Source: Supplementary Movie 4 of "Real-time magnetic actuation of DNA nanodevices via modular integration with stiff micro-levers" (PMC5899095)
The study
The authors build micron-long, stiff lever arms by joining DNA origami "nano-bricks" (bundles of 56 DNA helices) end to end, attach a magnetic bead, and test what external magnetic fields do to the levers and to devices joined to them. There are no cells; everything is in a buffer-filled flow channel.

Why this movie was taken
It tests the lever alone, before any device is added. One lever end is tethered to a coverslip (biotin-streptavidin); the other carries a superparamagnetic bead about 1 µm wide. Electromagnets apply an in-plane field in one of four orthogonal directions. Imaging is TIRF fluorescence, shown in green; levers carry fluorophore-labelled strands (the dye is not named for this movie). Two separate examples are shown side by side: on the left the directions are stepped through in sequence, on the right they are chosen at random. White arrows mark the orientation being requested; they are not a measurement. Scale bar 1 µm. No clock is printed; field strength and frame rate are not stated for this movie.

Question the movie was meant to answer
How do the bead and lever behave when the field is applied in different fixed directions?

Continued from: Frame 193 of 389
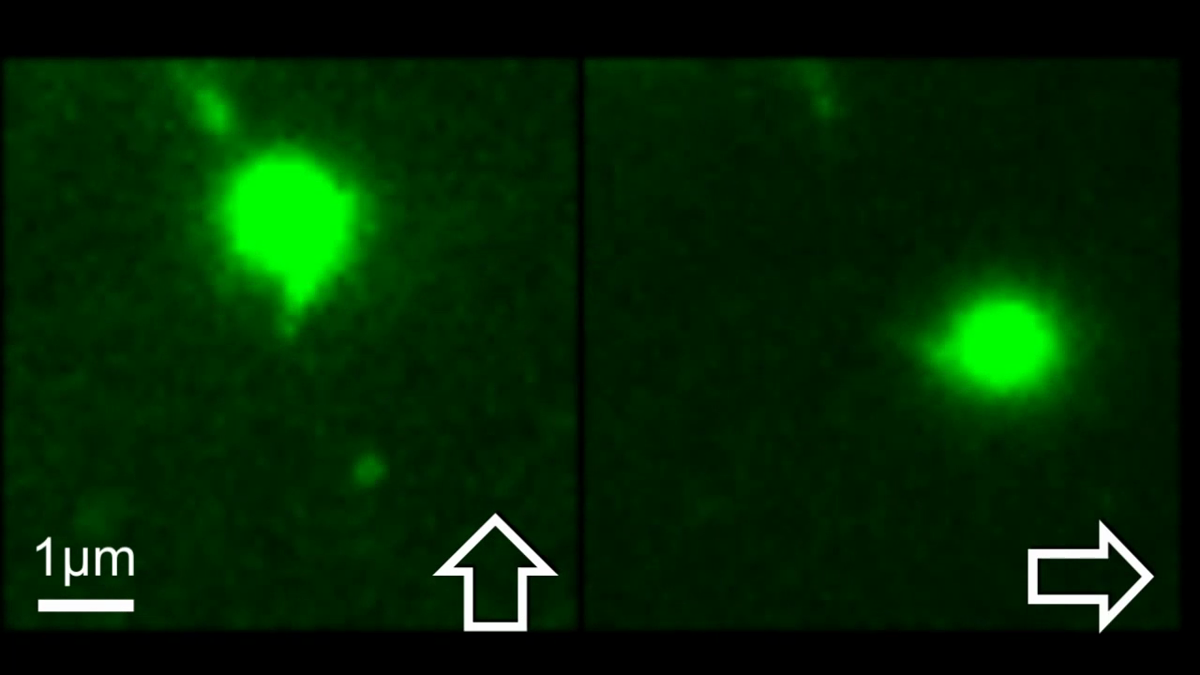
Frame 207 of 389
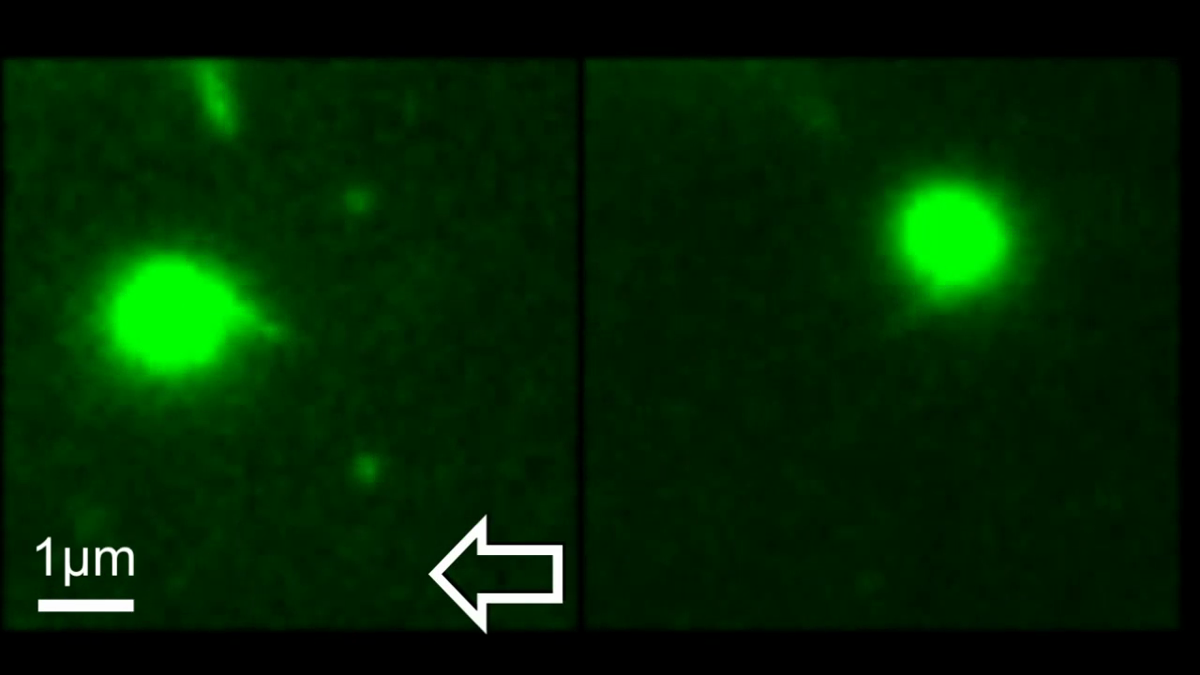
The sequential lever continues its third cycle, swinging about 80° counterclockwise from the second direction toward the third while its tip stays anchored and the bead remains roughly 1.2 µm away. It first holds the old request within several degrees, creeps some 20° over about four frames, then turns another 60° in about five, ending roughly 10° short. The turn may start while the old arrow is still drawn, though that early creep is no larger than the wobble in other holds. The slow start could reflect a field still building up or brief surface sticking.

The random-order lever holds within several degrees, then sweeps about 60° counterclockwise, mostly within the last five frames, with no new arrow to name its target.

The exposed sequential lever lies about 10–20° clockwise of its bead centre both at rest and while turning. This supports off-centre attachment, though it cannot exclude some give at the joint. Both swings carry the bead around its anchor without visible buckling, but torque and gradient pulling remain unseparated.

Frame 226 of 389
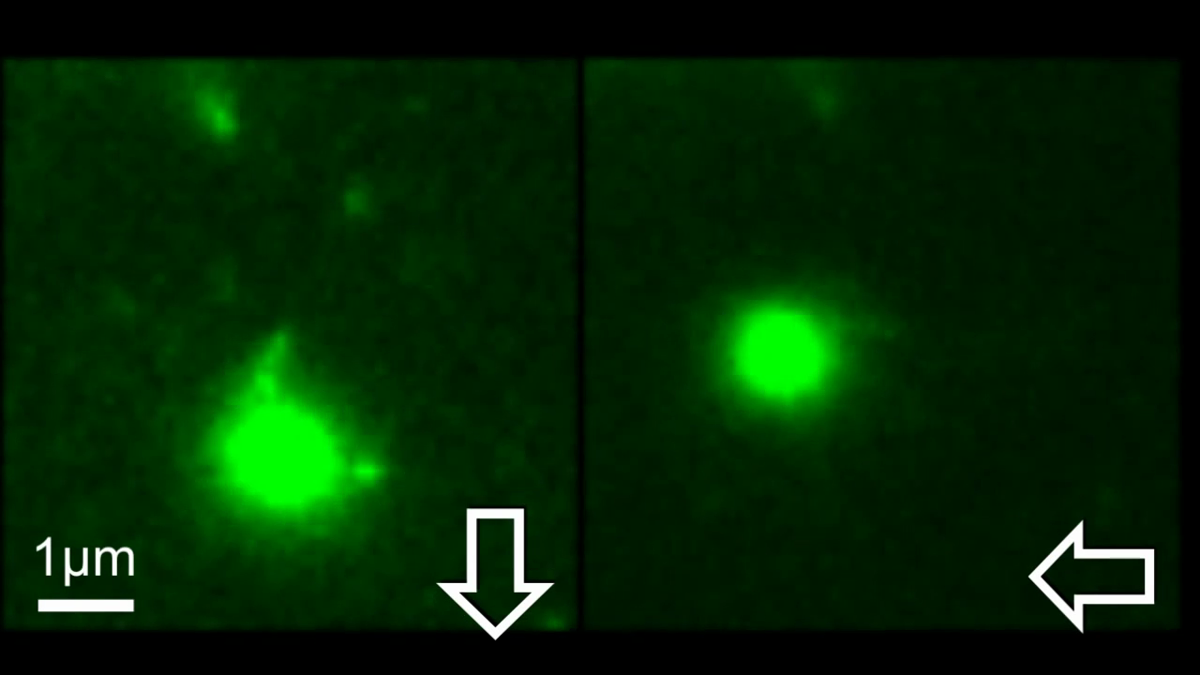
The field drives a fourth full reversal of the random-order lever and carries the sequential lever to its fourth direction. The random-order lever adds roughly 130° counterclockwise to its earlier 60°, mostly within ten frames, and settles up to 12° past its request. It shows no clear pause at the quarter direction, which weakens the idea that every reversal rests there, though a rotating field remains possible. All four reversals ran counterclockwise, and this one repeats the pair of directions of the first. A small angular offset, or the way the field is switched, probably selects the sense, since torque alone would favour neither at exact opposition.

The sequential lever closes its 10° gap, holds within about 5°, then accelerates through some 85°, mostly in six frames. Its arrow appears with about a quarter turn's last 25–30° still to go, and the lever closes that within two frames. Its bead stays about 1.2 µm from the fixed tip and stops beside the stationary spot, which is not part of the assembly. The exposed lever lies 10–25° clockwise of the bead centre for most of this, still favouring off-centre attachment. Torque and gradient pulling remain unseparated.

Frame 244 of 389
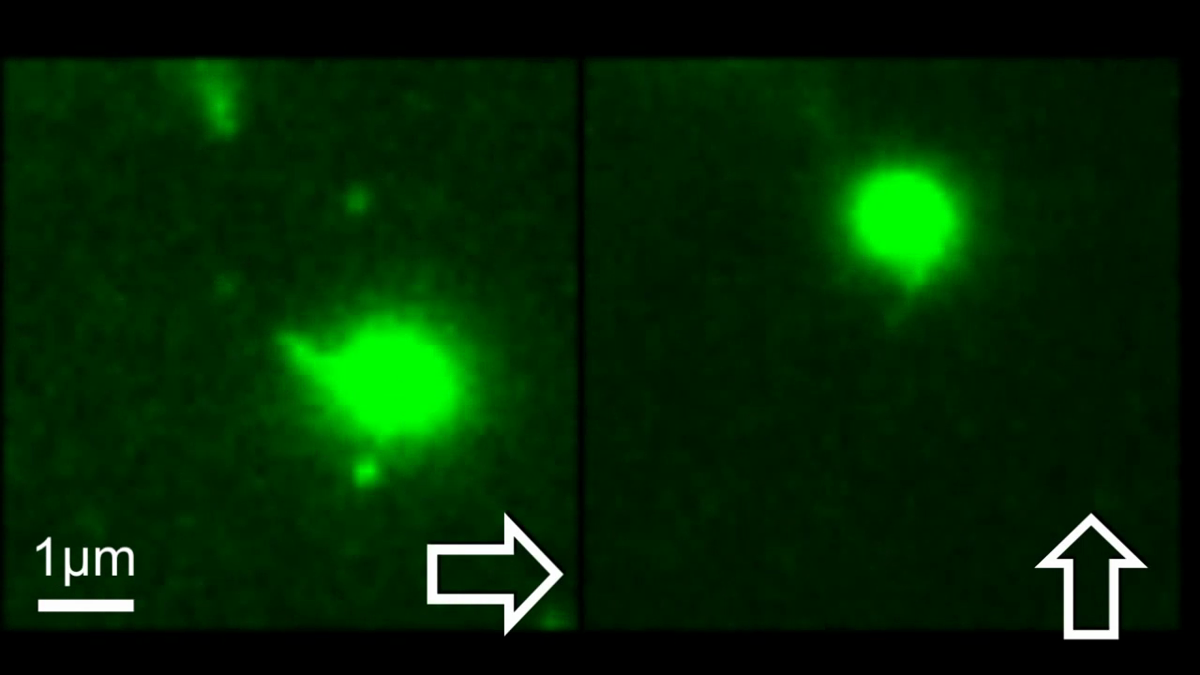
Both levers are driven a quarter turn in opposite senses, and neither turns at a steady rate. The sequential lever hovers 5–15° past its fourth direction for about a dozen frames. It then speeds up counterclockwise toward the first, covering nearly 50° in the last three frames and stopping roughly 20° short. While hovering, its bead overlaps the stationary spot and later uncovers it unmoved, so this stuck material neither blocks the bead nor is swept along.

The random-order lever turns about 110° clockwise around its fixed tip. It lingers about 20° short of the newly drawn request, then jumps past it by roughly 6–8° within three frames. This stepped approach could reflect brief surface sticking and release, or a field changing in stages.

Its exposed arm lies 10–20° clockwise of its bead centre, leading rather than trailing this clockwise turn, which strengthens the case for off-centre attachment over drag. Both beads stay about 1.1–1.4 µm from their anchors, so neither arm visibly buckles.

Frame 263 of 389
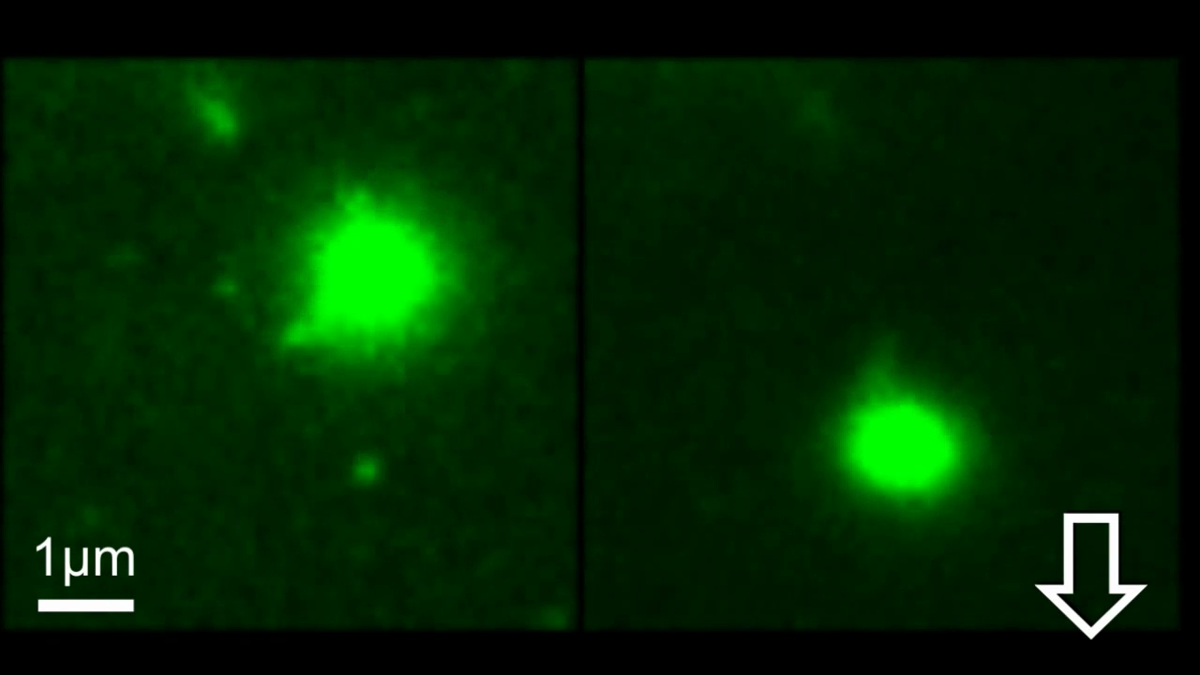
The field reverses the random-order lever completely for a fifth time, while the sequential lever reaches its first direction, completing three full cycles, and moves on. The random-order lever eases off its hold, then sweeps about 130–140° in eight frames, slowing as it lines up and ending about 5–9° past its request. It reaches the quarter direction at its fastest, with at most a brief slowing just beyond, so a rest there is not needed. This reversal is also counterclockwise and repeats the directions of the second one. Five in a row suggests a fixed bias, such as imperfectly opposed fields or a moment set at an angle to the lever, more than thermal chance. Its bead dims mid-sweep without clear arm shortening, which still fits tilting, since TIRF is sensitive to small rises.

The sequential lever hovers 5–15° short of its request, then turns some 40° in six frames, beginning under the old arrow and remaining roughly 50° short of the second direction. Both exposed arms stay clockwise of their bead centres, again favouring off-centre attachment.

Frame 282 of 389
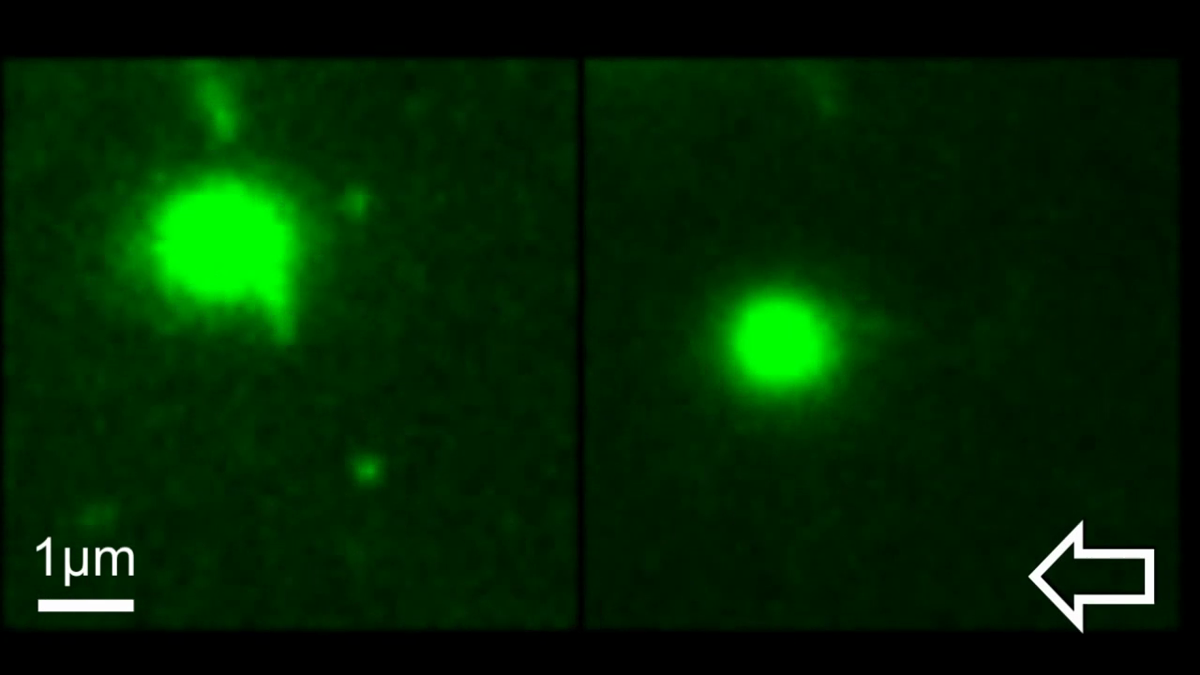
The sequential lever relaxes into its second direction again, on the fourth pass through the cycle. It turns about 35° counterclockwise in three frames, then by smaller and smaller steps, nearly stopping roughly 10° past the request. Such slowing is expected when viscous drag opposes a restoring torque that weakens near alignment, though gradient pulling would give the same curve. It then speeds up toward the third direction, turning about 25° in the last six frames. That start precedes loss of the old arrow, so the field has probably already begun to change.

The random-order lever stays some 10–15° past its reversed direction, then sweeps about 95° clockwise in nine frames. It is still about 30° short when its new arrow appears and ends about 6° short. This quarter turn takes the shorter way round, so any counterclockwise bias probably matters only near full opposition. Its exposed arm again appears to lead the clockwise turn by about 15°, favouring off-centre attachment over drag. Both beads stay about 1.1–1.2 µm from their anchors.

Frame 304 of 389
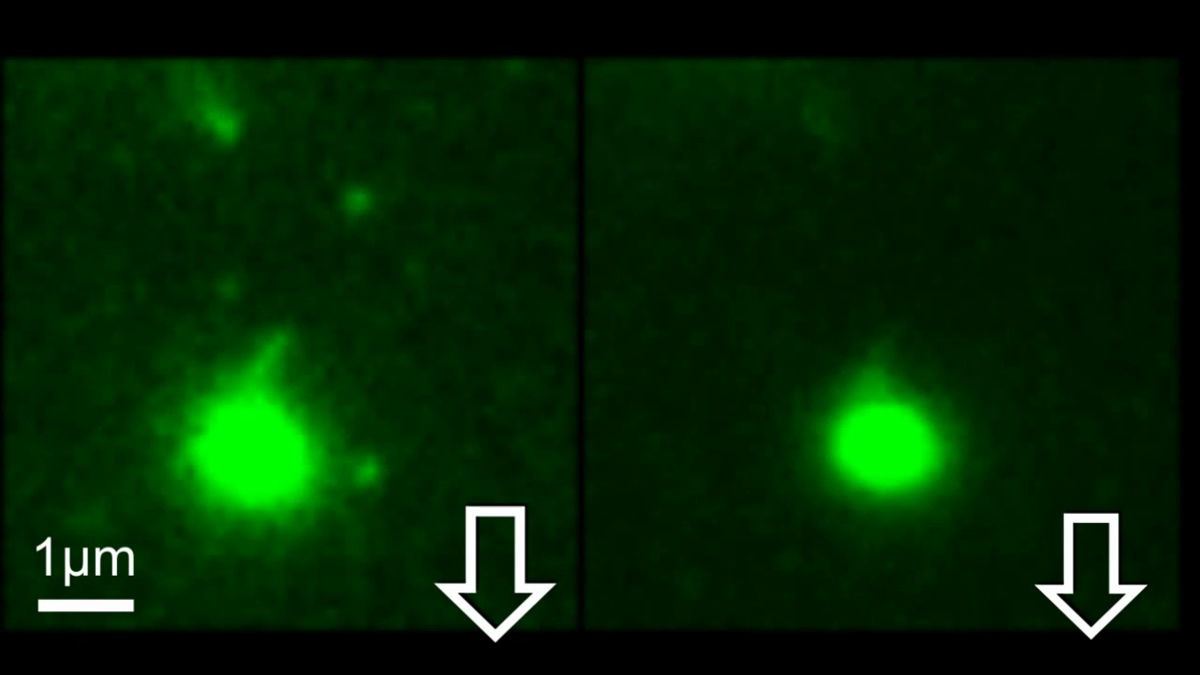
The field carries the sequential lever through one requested direction and most of the way to the next, while the random-order lever makes a single quarter turn and is then held firmly. The sequential lever turns about 45° counterclockwise in four frames. It then hovers 3–11° short of its request, as a lever in a magnetic restoring field would. It creeps off under the old arrow and sweeps about 65° in the last four frames, stopping roughly 15° short of the new direction.

The random-order lever also starts under its old arrow. It covers about 80° counterclockwise within eight frames, then stays within a few degrees of alignment. Its exposed arm remains clockwise of its bead centre even while held, again favouring off-centre attachment.

A faint second point beside the sequential bead stays behind as the bead leaves, so it is probably stuck material, not a second lever. Both beads now lie on the side of the same arrow, which still cannot separate torque from gradient pulling.

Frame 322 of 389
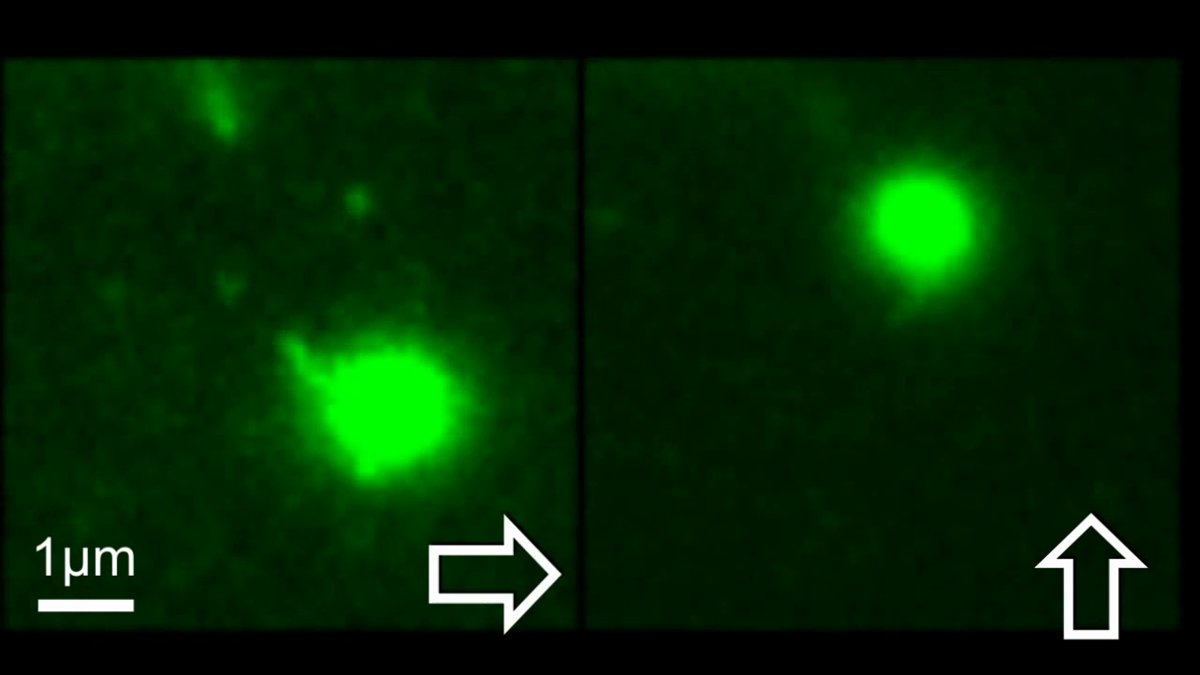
The random-order lever undergoes a sixth full reversal, again counterclockwise, while the sequential lever passes through one request and starts for the next. From close alignment, the random-order lever turns about 165° around its tip. It starts slowly, covers some 50° in three frames as it crosses perpendicular, then slows to roughly 15° short. Torque on a lasting moment would be greatest there and fade toward alignment, as seen here. A sideways gradient pull on a tethered bead gives nearly the same profile, so the two remain unseparated. The random requests have now run twice through one seven-step order, and this step begins it again. The repeated sense may therefore reflect a repeated command as well as a fixed angular bias near exact opposition.

The sequential lever closes its roughly 15° gap, then hovers 5–18° past the request for about ten frames. It next accelerates by some 40° in six, ending about 35° short of the newly drawn direction. Its bead overlaps the stuck spot without being held by it. The exposed arm still lies about 15–20° clockwise of the bead centre, consistent with off-centre attachment.

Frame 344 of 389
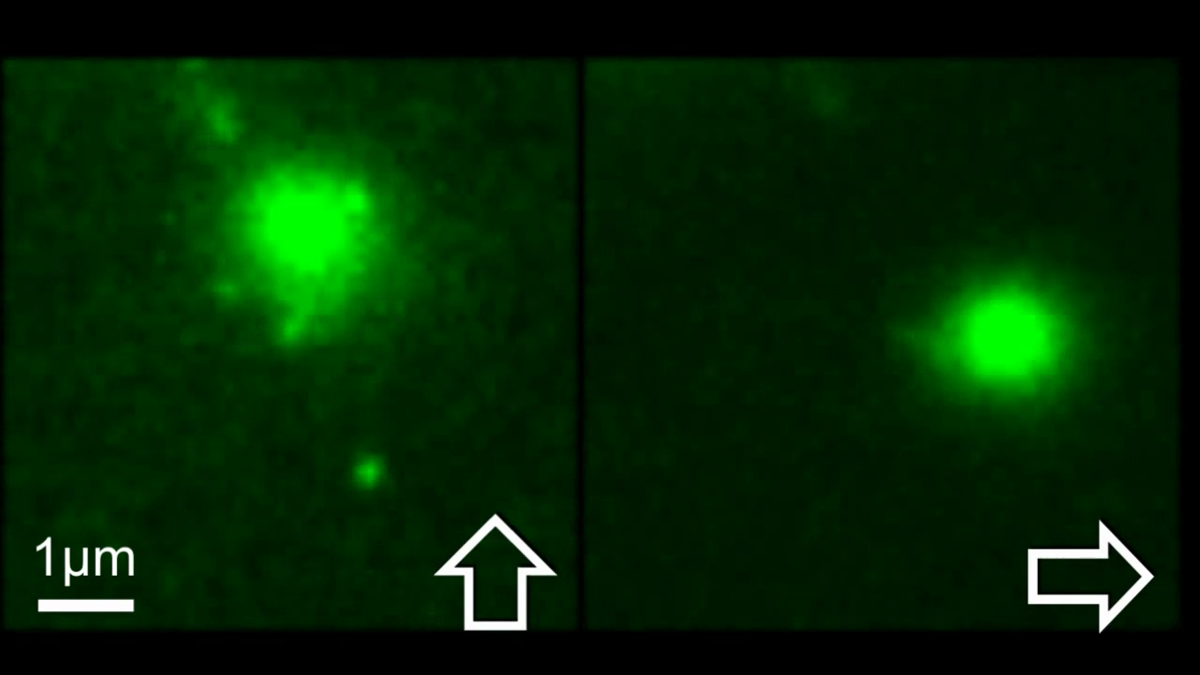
The field brings both levers into alignment with their requests, then drives each through a fast quarter turn. The sequential lever turns counterclockwise by about 35° over eleven frames in shrinking steps, as expected when drag opposes a weakening restoring torque. Partway through, its bead dims modestly and the projected arm shortens from about 1.2 to 1.05 µm, both recovering within about five frames. It holds within about 5°, then edges off and covers roughly 65° in the last four frames, ending about 10° short of its newly drawn request. During this fast turn its bead nearly vanishes for two frames and the projected arm shortens to about 0.9–1 µm. The anchored tip and the spots on the glass stay bright, so the bead has probably lifted out of the TIRF layer on a steeply tilting lever. It is already coming back at the end.

The random-order lever closes its last 12° and holds within a few degrees. It then swings clockwise by some 25° under the old arrow and another 60° in three frames, stopping nearly aligned with its next request. This again takes the shorter way, so the counterclockwise preference still appears only in full reversals. Both exposed arms lie clockwise of their bead centres during these opposite turns, favouring off-centre attachment over drag. Torque and gradient pulling remain unseparated.

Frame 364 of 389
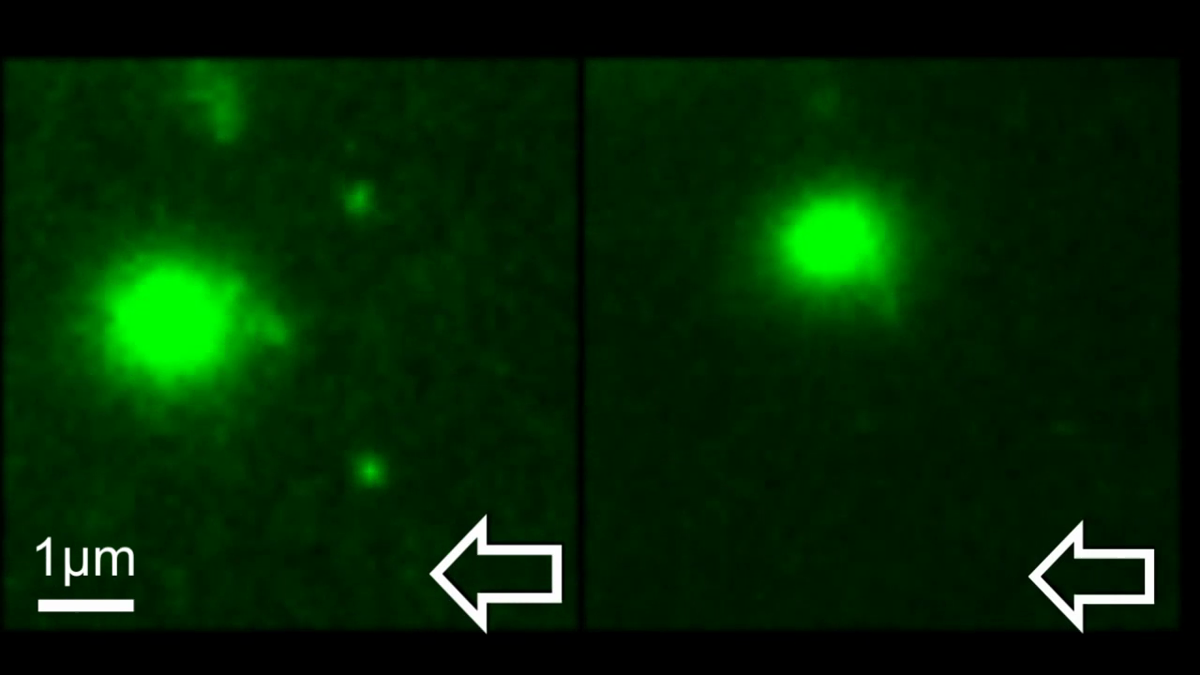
The random-order lever is being driven through what looks like its seventh full reversal, again counterclockwise, while the sequential lever nearly completes another quarter turn. From near alignment, the random-order lever edges off under its old arrow, then turns about 95° in the last seven frames. It crosses the perpendicular near its fastest, where torque on a lasting moment would be greatest, and remains roughly 50–60° short of its new request. Near the perpendicular its bead dims and the projected arm shortens from about 1.15 to 1.0 µm. Both recover three frames later, fitting a brief tilt out of the TIRF layer.

The sequential lever drifts from about 10° short of its request to 10–15° past it, then swings some 70° in seven frames, ending about 8° short of the next. Its bead leaves behind an unmoved spot, probably stuck material. Both exposed arms stay clockwise of their bead centres, favouring off-centre attachment. Torque and gradient pulling remain unseparated.

